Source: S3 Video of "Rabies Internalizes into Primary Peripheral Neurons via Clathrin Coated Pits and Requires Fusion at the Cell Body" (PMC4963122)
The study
The authors grow embryonic rat neurons in microfluidic devices in which microchannels (10 µm wide, 500 µm long) separate neurite ends from cell bodies. They add virus to the neurite side and test how it enters and where it fuses. The virus, rVSV CVS G, is a vesicular stomatitis virus carrying the rabies CVS-11 glycoprotein instead of its own.

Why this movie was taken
Fusion by this glycoprotein depends on low pH, so virus was imaged live together with a marker of acidified compartments. Dorsal root ganglion neurites in a microchannel: CellTracker (CT, red) fills the neuronal cytoplasm; AF647-labelled virus (CVS, blue); LysoTracker (green) accumulates in acidified endosomes. Left panel, all three colours; right panel, apparently the same field without red. The cell-body side is toward the top. Spinning-disk confocal, one frame every 3 s, 50 frames (clock 00:00 to 02:27, min:s), 1 h after infection. No scale bar.

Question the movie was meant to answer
How do virus particles and LysoTracker-positive compartments move in the neurites, and do their signals coincide or not?

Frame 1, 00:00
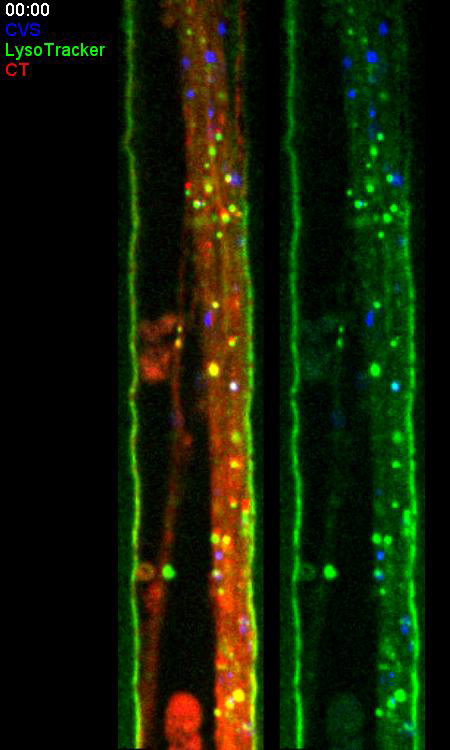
Sensory neurites run through the microchannel as a thick bundle, with one thin neurite apart from it, linking the virus-exposed ends to cell bodies hundreds of micrometres away. In axons generally, dynein hauls endosomes along microtubules toward the soma and kinesins drive outward traffic, while the V-ATPase acidifies the endosome lumen. LysoTracker, a weak base, is trapped where that lumen is acidic. Rabies glycoprotein needs low pH to fuse, so the question is whether virus travels inside acidified carriers or in compartments not yet acidic enough.

One hour after infection, virus has already entered this stretch of channel, and its particles lie scattered along the bundle among many LysoTracker-positive endosomes. The two populations only partly coincide: one bright spot midway along the bundle carries both signals, and a few others overlap or abut, but several particles, notably toward the cell bodies, lack an evident LysoTracker signal. In so dense a bundle, overlap could also come from neighbouring axons, and moving carriers may appear offset between channels. LysoTracker signal along the channel walls is probably adsorbed dye, not endosomes. The rounded CellTracker-filled bodies beside the neurites may be swellings or fragments. A single frame cannot show which carriers are moving; shared movement would be the stronger test.

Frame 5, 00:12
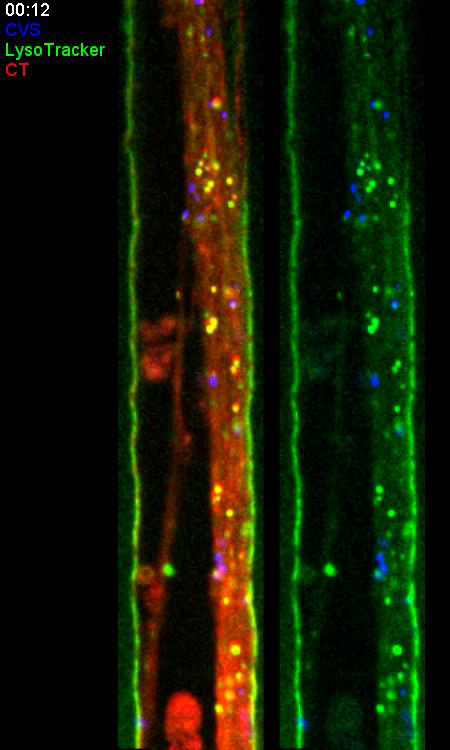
Virus-carrying vesicles are running toward the cell bodies, many without accompanying LysoTracker signal. The clearest case is in the thin neurite, away from the crowded bundle: a virus particle travels steadily toward the soma and by 00:06 overtakes a small LysoTracker-positive compartment, which creeps the same way at roughly 0.3 µm/s. Using the 10 µm channel as a ruler, the virus averages about 1.6 µm/s and peaks above 2 µm/s, within the range of dynein-driven transport in other axons and far beyond diffusion over this distance. It is therefore probably inside a dynein-hauled endosome whose lumen is not acidic enough to hold much dye. A larger acidic compartment farther from the soma barely moves.

The double-positive spot I pointed out midway along the bundle now looks more like chance overlap: virus moves on somaward while a LysoTracker spot appears to stay behind, although loss of dye cannot be excluded. The large LysoTracker-positive compartment nearby also advances somaward, more slowly. Lower in the bundle, a nearly stationary virus spot keeps its LysoTracker signal, so some virus may occupy acidic compartments.

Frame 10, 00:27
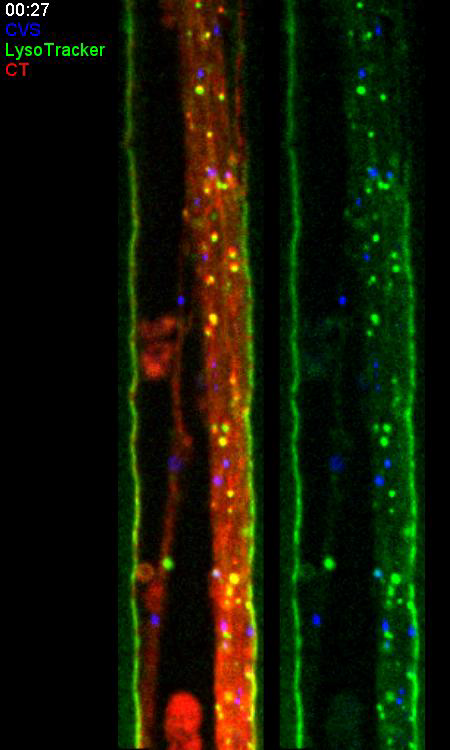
Somaward virus traffic continues along the thin neurite: a second carrier enters from the virus-exposed side at 00:12, passes the larger LysoTracker-positive compartment there between 00:18 and 00:21, and runs on without visibly gaining dye. It averages about 1.5 µm/s, slowing to about 0.8 µm/s in the last 3 s, while that acidic compartment shifts only about 0.5 µm somaward and then stalls. Another LysoTracker-negative virus follows at roughly 2.4 µm/s, if the last two frames show the same particle. Sharing a neurite yet moving so differently, these are separate carriers, probably with different motor activity or tethering.

In the bundle, one virus similarly passes the nearly stationary double-positive spot, which keeps both signals throughout and may be virus in an arrested acidic endosome. A large LysoTracker compartment beside it averages about 0.4 µm/s and slows, while the one I followed farther toward the soma has almost stopped. Another virus holds still from 00:18 while a LysoTracker spot lies beside it at 00:18 and 00:24 but not at 00:21 or 00:27, showing how crossing traffic creates transient overlap. Dim, weakly acidic lumens could still escape detection.

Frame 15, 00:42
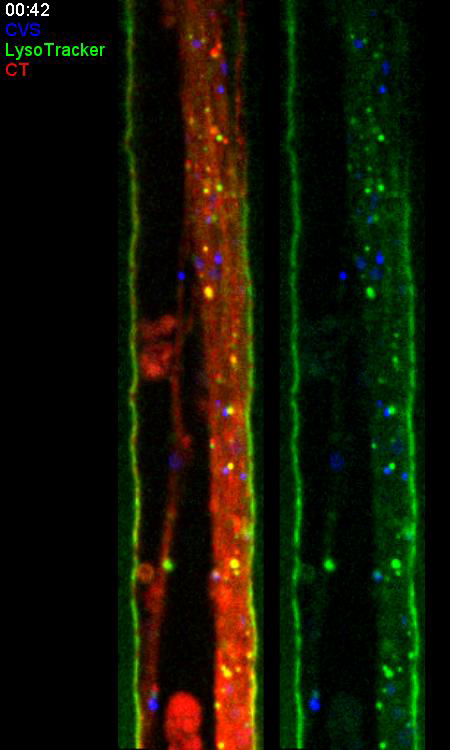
Virus carriers can pause and apparently reverse, so transport is not one uninterrupted run. In the thin neurite, the slowing carrier continues somaward until 00:33, about 6 µm in 6 s, then a virus spot backs toward its starting position by 00:42. It carries no evident LysoTracker signal throughout. A true reversal is the simplest reading, but the virus following behind, which seems to pass the parked acidic compartment by 00:30, is then lost where viruses dim, probably because the neurite leaves focus, so an exchange of particles remains possible. In other axons, virus-carrying endosomes use both dynein and kinesin-1 [PMC2677547], so outward motors may have taken over briefly here. The virus ahead advances only about 2 µm, mostly in the last 3 s, while the acidic compartment stays parked.

In the bundle, virus overlaps the large LysoTracker compartment at 00:33, but LysoTracker-negative particles pass somaward and it creeps on at roughly 0.15 µm/s. Two virus–LysoTracker pairs lie side by side at 00:42; the upper acidic compartment was there before its virus neighbour arrived, favouring an encounter. The persistent double-positive spot still does not move.

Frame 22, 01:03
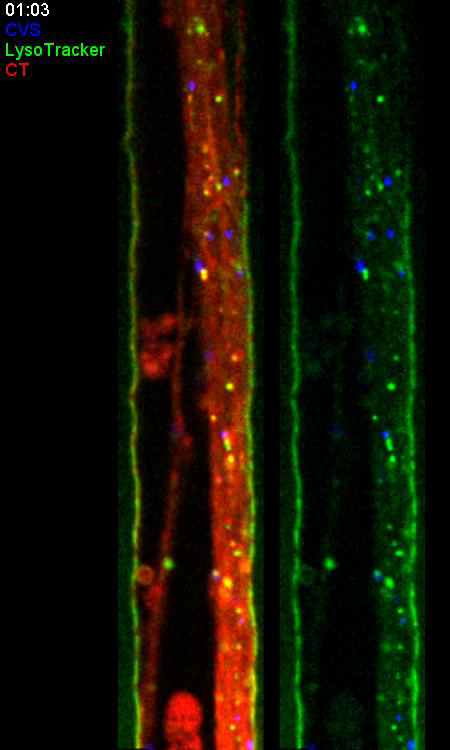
Virus carriers resume somaward runs after pausing and keep parting from acidic compartments. In the thin neurite, the carrier that had reversed now runs toward the soma again at about 2 µm/s. The one ahead backs away from the soma at about 0.8 µm/s, and the two apparently cross near 00:48 (steady speeds favour crossing over a bounce). Such bidirectional movement fits dynein and kinesin trading control. A third carrier and a small LysoTracker compartment run somaward side by side at about 1 µm/s from 00:42 to 00:45; the virus then speeds up to about 1.6 µm/s, leaves the dye behind by 00:48, and passes the parked compartment by 00:54. Their brief shared run shows that matched movement over one interval does not prove a shared lumen. The dim virus seen afterward is probably the outward-moving one, fading where the neurite leaves focus.

In the bundle, the upper pair from 00:42 separates within 3 s as virus runs on, confirming an encounter. The lower pair's virus lingers until 00:57, then moves ahead with a LysoTracker streak just behind, so shared transport remains unresolved. The large acidic compartment stalls after about 00:54, and virus abuts it only at 01:03. The stationary double-positive spot persists.

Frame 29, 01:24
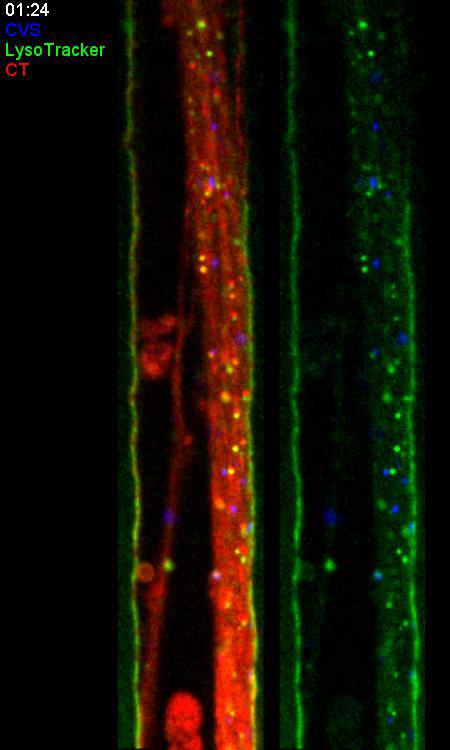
Virus carriers keep changing speed and direction independently of the acidic compartments they meet. In the thin neurite, a new carrier runs somaward at about 1.1–1.5 µm/s until 01:09, slows to about 0.5–0.7 µm/s, lies against the parked LysoTracker compartment at 01:21, and is gone from it by 01:24 without visibly gaining dye. Meanwhile the dim virus nearer the soma keeps drifting outward at about 0.4 µm/s, probably under kinesin, and has now backed away for more than 30 s. The single brighter virus spot at 01:24 lies where the two would meet, so it is probably both crossing.

In the bundle, the virus abutting the large acidic compartment moves on by 01:06, leaving that compartment nearly still; by 01:24 it resolves into two spots, through either fission or neighbours separating. Lower down, the virus that had moved ahead of a LysoTracker streak apparently drifts back outward nearly 3 µm, overlaps an acidic compartment at 01:09, and from 01:12 stays parked beside one. Their visible offset suggests adjacent compartments, since the stationary double-positive spot overlaps more closely and remains the best candidate for virus in an acidic lumen.

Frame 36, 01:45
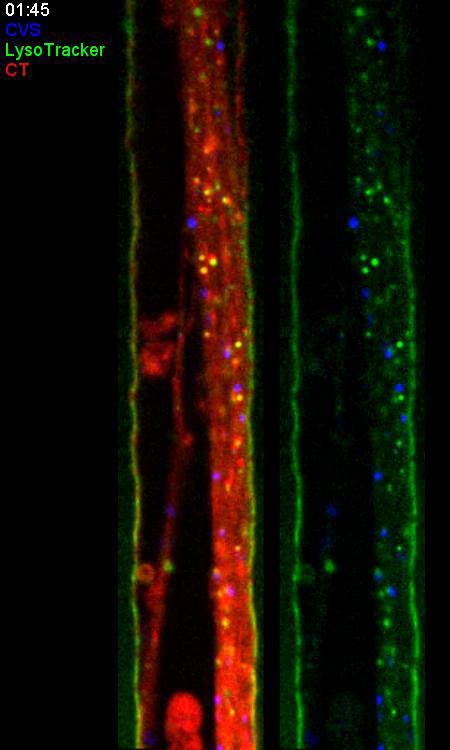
Virus carriers keep running somaward past acidic compartments, but some acidic compartments now move fast too, so speed alone does not separate the two populations. In the bundle, virus overlaps a LysoTracker compartment at 01:36. By 01:39 they are about 2 µm apart, and both run somaward, virus at about 1 µm/s and LysoTracker at about 0.8 µm/s. They are probably distinct carriers following nearby routes. The virus abuts a parked LysoTracker pair at 01:42 and has cleared it by 01:45, when the trailing acidic compartment reaches that pair.

In the thin neurite, the bright spot at 01:24 resolves into a faint somaward runner and an outward-drifting virus, supporting the crossing I proposed. The outward virus comes within about 1 µm of the parked acidic compartment at 01:30, then apparently turns back: it lies about 6 µm somaward of it by 01:39 and drifts outward again by 01:45, still dye-negative. Two other viruses pass that compartment somaward, one at 01:36–01:39 and one at 01:42–01:45, the second at nearly 2 µm/s, neither with evident LysoTracker signal. The bundle's side-by-side pair is gone from its place by 01:27, though crowding hides whether its members left together. The stationary double-positive spot persists.

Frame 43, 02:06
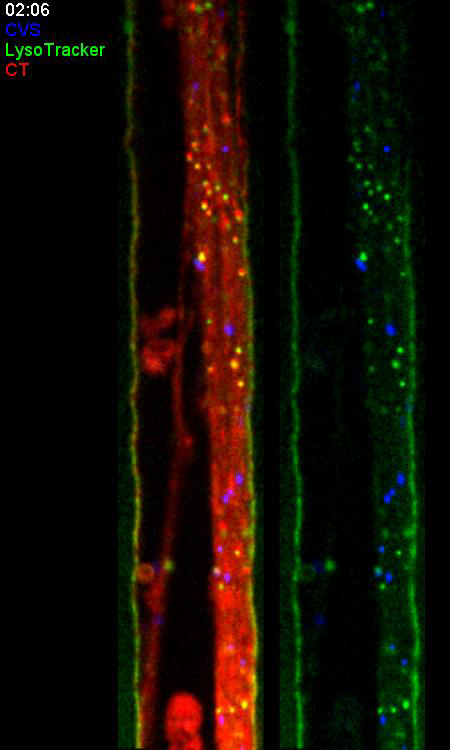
Virus carriers meet acidic compartments, even linger beside them, yet the signals mostly stay separable. In the thin neurite, a virus on the soma side of the parked LysoTracker compartment drifts outward, overlaps or touches it at about 01:54–02:00, then lies 1–2 µm away, with no visible gain of dye. A second virus enters somaward at about 1.5 µm/s, pauses at 01:48–01:57, runs again and stalls by 02:06 before reaching it. These pauses probably reflect changing motor activity or tethering.

In the bundle, one bright LysoTracker-negative virus runs somaward at about 1.3–1.8 µm/s until 01:54. The brightest of three clustered acidic compartments leaves the other two at about 0.7 µm/s, then creeps. Virus reaches the remaining pair by 01:51, and a second virus is there by 01:57. The two acidic compartments close from about 1 µm apart to a single spot at 02:06, by overlap or by fusion, while virus signal remains slightly offset, suggesting adjacent stalled carriers, although contact or fusion with virus carriers cannot be excluded. Another virus–dye overlap nearer the soma at 02:00 is gone by 02:03. The stationary double-positive spot persists.

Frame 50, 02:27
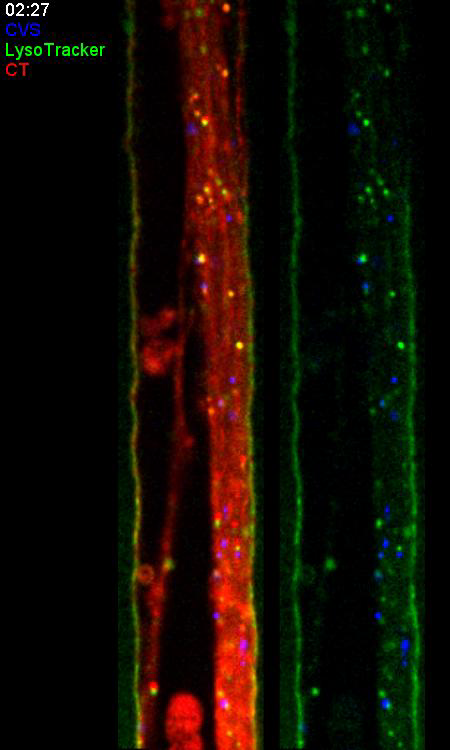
Virus carriers still run somaward without acquiring lasting LysoTracker signal. In the bundle, one overlaps an acidic compartment at 02:09, lies ahead of it by 02:12, and appears to continue past the acidic cluster nearer the soma at about 2 µm/s until 02:24, dye-negative (assuming one particle throughout). This run probably reflects sustained dynein activity in a carrier with little lumenal acid.

The stalled virus–LysoTracker pair is still together, with virus shifting from its outward side to its flank. From 02:18 the second virus at this site drifts about 1.6 µm outward and ends beside another small acidic compartment, so the two viruses are separate from each other. Adjacent carriers remain likelier than a shared lumen, but prolonged contact weakens chance passage. The stationary double-positive spot also persists.

In the thin neurite, virus has left the parked acidic compartment, while another LysoTracker-positive compartment enters somaward at about 1 µm/s, judged from the last two frames. Acidic compartments thus also travel, but the movie favours virus transport mainly in separate carriers that are non-acidic or only weakly acidic. Whether that holds fusion back depends on how weak the acid is, which this dye cannot tell.

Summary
Sensory neurites carry rabies-glycoprotein virus from the exposed ends toward the cell bodies, alongside acidic compartments that are more often slow or parked. At 00:00, virus and LysoTracker signals are scattered through the bundle and coincide only partly. In the thin neurite, virus first overtakes a small creeping acidic compartment (by 00:06), then carriers repeatedly pass a larger one that stalls and stays parked (00:18–00:21, by 00:54, 01:21–01:24, 01:36–01:39, 01:42–01:45) without visibly gaining dye. Somaward runs are mostly about 1–2 µm/s, probably dynein-driven inside endosomes, though the movie labels neither motors nor membrane. Virus also pauses, apparently reverses (00:33–00:42) and drifts outward, one probably from 00:42 to 01:30 before turning again, perhaps as kinesin prevails. Many acidic compartments creep or stall, but some run at 0.7–1 µm/s (00:42–00:45, 01:39–01:45, 02:27). In the bundle most encounters end within seconds, but one stationary spot keeps both signals to 02:27, and one virus–LysoTracker site persists from 01:51. Glycoprotein-mediated fusion needs acid, so weakly acidic carriers could deliver virus still unfused close to the soma; but rabies glycoprotein takes its post-fusion form already at about pH 6.7–6.4 [PMC11864512], so dim dye does not prove the virus unfused, and fusion itself is not shown.

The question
Partly, with a fairly clear direction: virus moves somaward mostly without coincident LysoTracker signal, while acidic compartments are more often slower or parked. The thin neurite gives the best evidence, because there is little overlapping traffic: virus there is essentially dye-free except while touching an acidic compartment. In the bundle, leaving out the stationary spot, about one virus spot in five overlaps dye, against one in eight expected by chance, so most overlap could be crowding. Pairs seen at 00:42 and 01:36 separate by 00:45–00:48 and 01:39, favouring encounters over shared carriers. The exceptions are the stationary double-positive spot (through 02:27) and the unresolved site (01:51–02:27). LysoTracker fades by half or more across neurites and walls alike, probably by bleaching, so late dye-negative calls are weaker. Mild acidity could escape detection. Other work disagrees: GFP-labelled rabies virus in sensory axons coincided with LysoTracker in about 76% of particles [PMC4148448], whereas an adenovirus travels motor axons mainly in near-neutral carriers [PMC2677547]. One field cannot settle this.

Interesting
1. Virus carriers reverse (00:33–00:42; a long outward drift to 01:30, then back somaward by 01:39). Dynein and kinesin may share one carrier. Confidence is high for the outward drift, moderate for single-particle reversals, since particles could be exchanged between 3 s frames or lost out of focus, and low for the motors. Test: faster single-particle imaging with acute dynein or kinesin-1 inhibition.

2. The double-positive spot barely moves while traffic passes. It could be virus in an arrested acidic endosome, possibly where early fusion or degradation occurs, or two stalled neighbours too close to resolve. Confidence is high for persistence, low for fate. Test: add a ratiometric pH probe, a late-endosome marker and a membrane-fusion reporter, then raise endosomal pH with bafilomycin.

3. In the thin neurite, an acidic compartment stays parked as virus passes or lingers beside it (01:54–02:00). Local tethering may hold it without blocking the track. Confidence is high for parking, low for mechanism. Test: label microtubules, the endoplasmic reticulum and Rab7, with correlative electron microscopy to look for contacts and to ask whether the neurite is one axon.

